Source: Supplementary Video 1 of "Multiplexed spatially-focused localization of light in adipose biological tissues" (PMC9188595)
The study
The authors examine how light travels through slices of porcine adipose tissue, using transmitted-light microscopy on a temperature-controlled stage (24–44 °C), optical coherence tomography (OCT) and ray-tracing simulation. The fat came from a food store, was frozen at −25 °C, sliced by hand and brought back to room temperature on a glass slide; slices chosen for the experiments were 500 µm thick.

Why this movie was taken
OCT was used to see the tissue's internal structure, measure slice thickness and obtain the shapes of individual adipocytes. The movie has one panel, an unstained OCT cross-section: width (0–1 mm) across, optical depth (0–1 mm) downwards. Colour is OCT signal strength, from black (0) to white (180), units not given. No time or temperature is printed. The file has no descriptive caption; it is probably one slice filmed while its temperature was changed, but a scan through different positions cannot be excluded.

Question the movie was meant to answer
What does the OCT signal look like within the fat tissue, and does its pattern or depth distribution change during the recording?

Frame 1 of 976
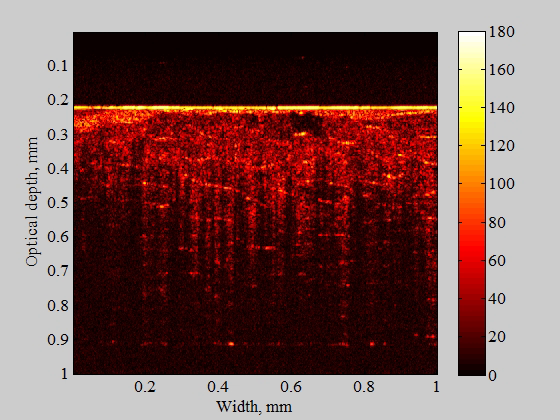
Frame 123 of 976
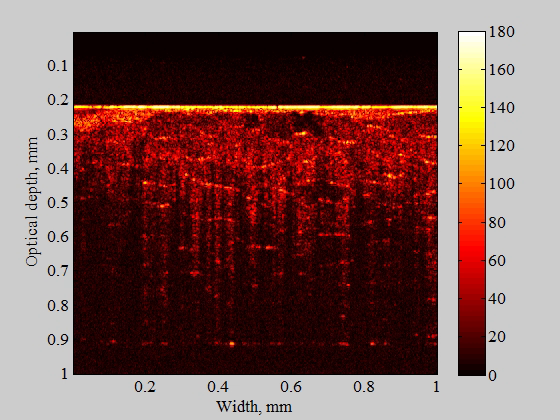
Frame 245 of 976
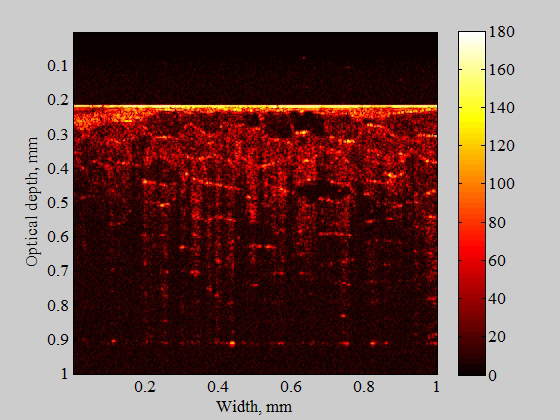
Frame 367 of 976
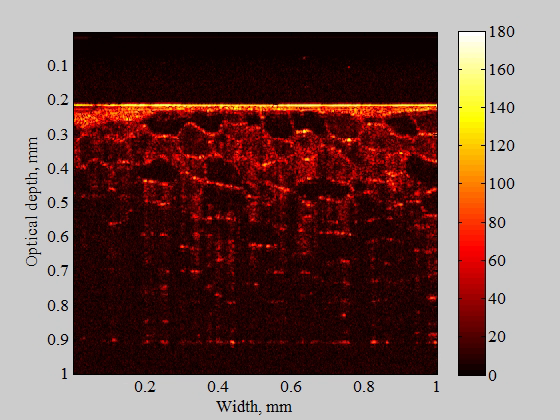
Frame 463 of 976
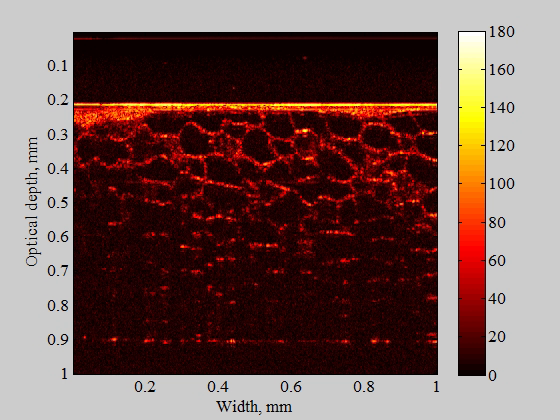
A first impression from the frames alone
Adipocytes clear one by one, and a deep cell clears before many shallower ones. Seen: the deep lens clears by about frames 167-245 while tissue directly above and below stays grainy; the cells near 0.5 and 0.83 mm width at about 0.3 mm depth stay grainy until about frames 418-446. No steady top-to-bottom or bottom-to-top order is visible. Established: pig triglycerides melt over a temperature range that depends on fatty acids and crystal form. Inference: thermal gradients across neighbouring cells should be small, so each droplet may have its own clearing point, set by composition, crystal form or freezing history. If so, OCT could give a label-free melting map at single-cell resolution.

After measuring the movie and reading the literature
Neighbouring fat cells turn clear at different times
In one warmed slice of pig fat, 26 of 33 pairs of adjoining fat cells lost their cloudiness at measurably different moments, and one deep cell faded before all 26 measured cells lying above its level; why they differ is untested.

The cause of the differences reported here could not be tested: there is one slice, one heating run, no measured temperature field and no chemistry.

Fat that is cloudy when cool turns clear as its crystals melt. The movie shows one slice of pig fat in cross-section by OCT during a continuous warm-up, captioned 24 to 37 C. Cloudy interiors darken and a honeycomb of walls is left.

The first reader said cells clear one by one, without depth order, and that a deep cell clears early. Part of this holds. Among 31 outlined cells, clearing times run from frame 195 to 457 with a typical error near 4 frames, and halves of a cell agree. Of 33 adjoining pairs, 26 differ clearly, 8 of them by more than 100 frames. The deep lens reaches its threshold before 26 of 26 shallower cells. Correcting for light lost on the way down leaves that count and the overall order unchanged. Its flanks darken while tissue above and below hardly changes.

Part needs narrowing. Each cell fades over about 214 frames, so the fades overlap. The top row does clear first (341 against 415, p=0.018), and the second row is fairly uniform. All three differences above 200 frames involve the lens. A surface cell was already darker than the lens at frame 1, and the lens centre lies under a dim column. Cell outlines explain clearing time only moderately better than outlines slid sideways, 61% against 43%.

Movement and gain change are excluded. A gradient or a cut-surface effect can explain why the top row leads, but not the lens, nor the 10 of 32 other overlapping pairs in which the deeper cell is earlier. Multiple scattering may still delay some deep cells, because the correction assumes single scattering.

The best reading is that melting ranges differ between these cells. Composition, crystal form and freezing history remain equally open; repeated freeze-melt cycles at one site would separate them.

The paper reports clearing of individual cells by lipid melting and a curve from one spot, but no per-cell timing in what I could read; Figs S1 and S2 would not open. The nearest opened study, PMC11895999, shows the same loss of scatter in warmed pig fat, averaged at a thermocouple. What is left as new is the spread between single cells in one slice, a modest detail on known physics.

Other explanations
1. Temperature gradient or a surface effect. For: the top row clears first (341 against 415, p=0.018). Against: no lateral trend (rho 0.01), no neighbour clustering (-0.16, p=0.93), and the deep lens clears 226 frames before the adjoining cell above it. Can explain the layer offset, not the lens or the 10 of 32 other inverted pairs. About 12% as the main cause.
2. Overlying attenuation or multiple scattering. For: shadow columns exist and one crosses the lens centre. Against: attenuation-corrected times keep the order (rho 0.97, lens 26 of 26); own time does not follow the latest overlying cell (rho -0.08, n=21). The correction assumes single scattering and an unknown display scale, so late deep cells may still be biased. About 8%.
3. Fluid replacing lipid, or blade-damaged cells. For: several early cells (id1, id6, id3, id4) lie at the cut face; no chemical contrast to test it. Against: the lens is deep and its outline stays fixed. About 8%; higher for surface cells.
4. Movement of sample or plane: 3 px axial, 0.1 px lateral, walls fixed. Under 3%.
5. Gain or display change: superficial band 65 to 68, air 5.2 to 4.8 up to frame 560. Under 2%.

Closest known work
Nearest opened: PMC11895999, OCT needle probe in pig subcutaneous fat warmed from 12 to 35 C. Same: scatter falls and cell outlines appear; inflection near 26 C in five samples; its abstract says transition temperatures varied, likely from composition. Differs: pixels averaged at a thermocouple, and a left-to-right front from a one-sided heater. Left as new: clearing times of single cells, their differences between adjoining cells, and the depth inversion, in one slice.
PMC5736729 (opened): human fat by NIRS, MR, DSC and OCT; cell interiors turn opaque below transition; polymorphs suggested for hysteresis; OCT averaged laterally.
PMC9727239 (opened): Raman unsaturation differs between lipid droplets in cultured marrow adipocytes; no melting.
PMC13185827 (opened): mid-infrared imaging of fat-tissue heterogeneity; no melting in the passages read.
Yanina et al. 2018 (J. Biomed. Opt. 23, 016003), cited in the supplement: not found, not read, and the likeliest earlier description.

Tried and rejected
Logistic fits were set aside because many curves are not sigmoid. Five regions (ids 25, 33, 35, 36, 39) merged cells or lacked signal and were dropped. Width, area and neighbour position did not predict timing; nor did the latest overlying cell. Depth did not at the 25% and 50% thresholds but did at 75%, and the top row is earlier at all thresholds. My first draft said touching cells differ by up to about 260 frames; that pair does not touch, and the adjoining maximum is 226. The absolute threshold of 15 is uninformative for dim cells that start near it. Speckle correlation follows the signal and was not used. Frames were not converted to temperature, since the ramp is not given frame by frame.

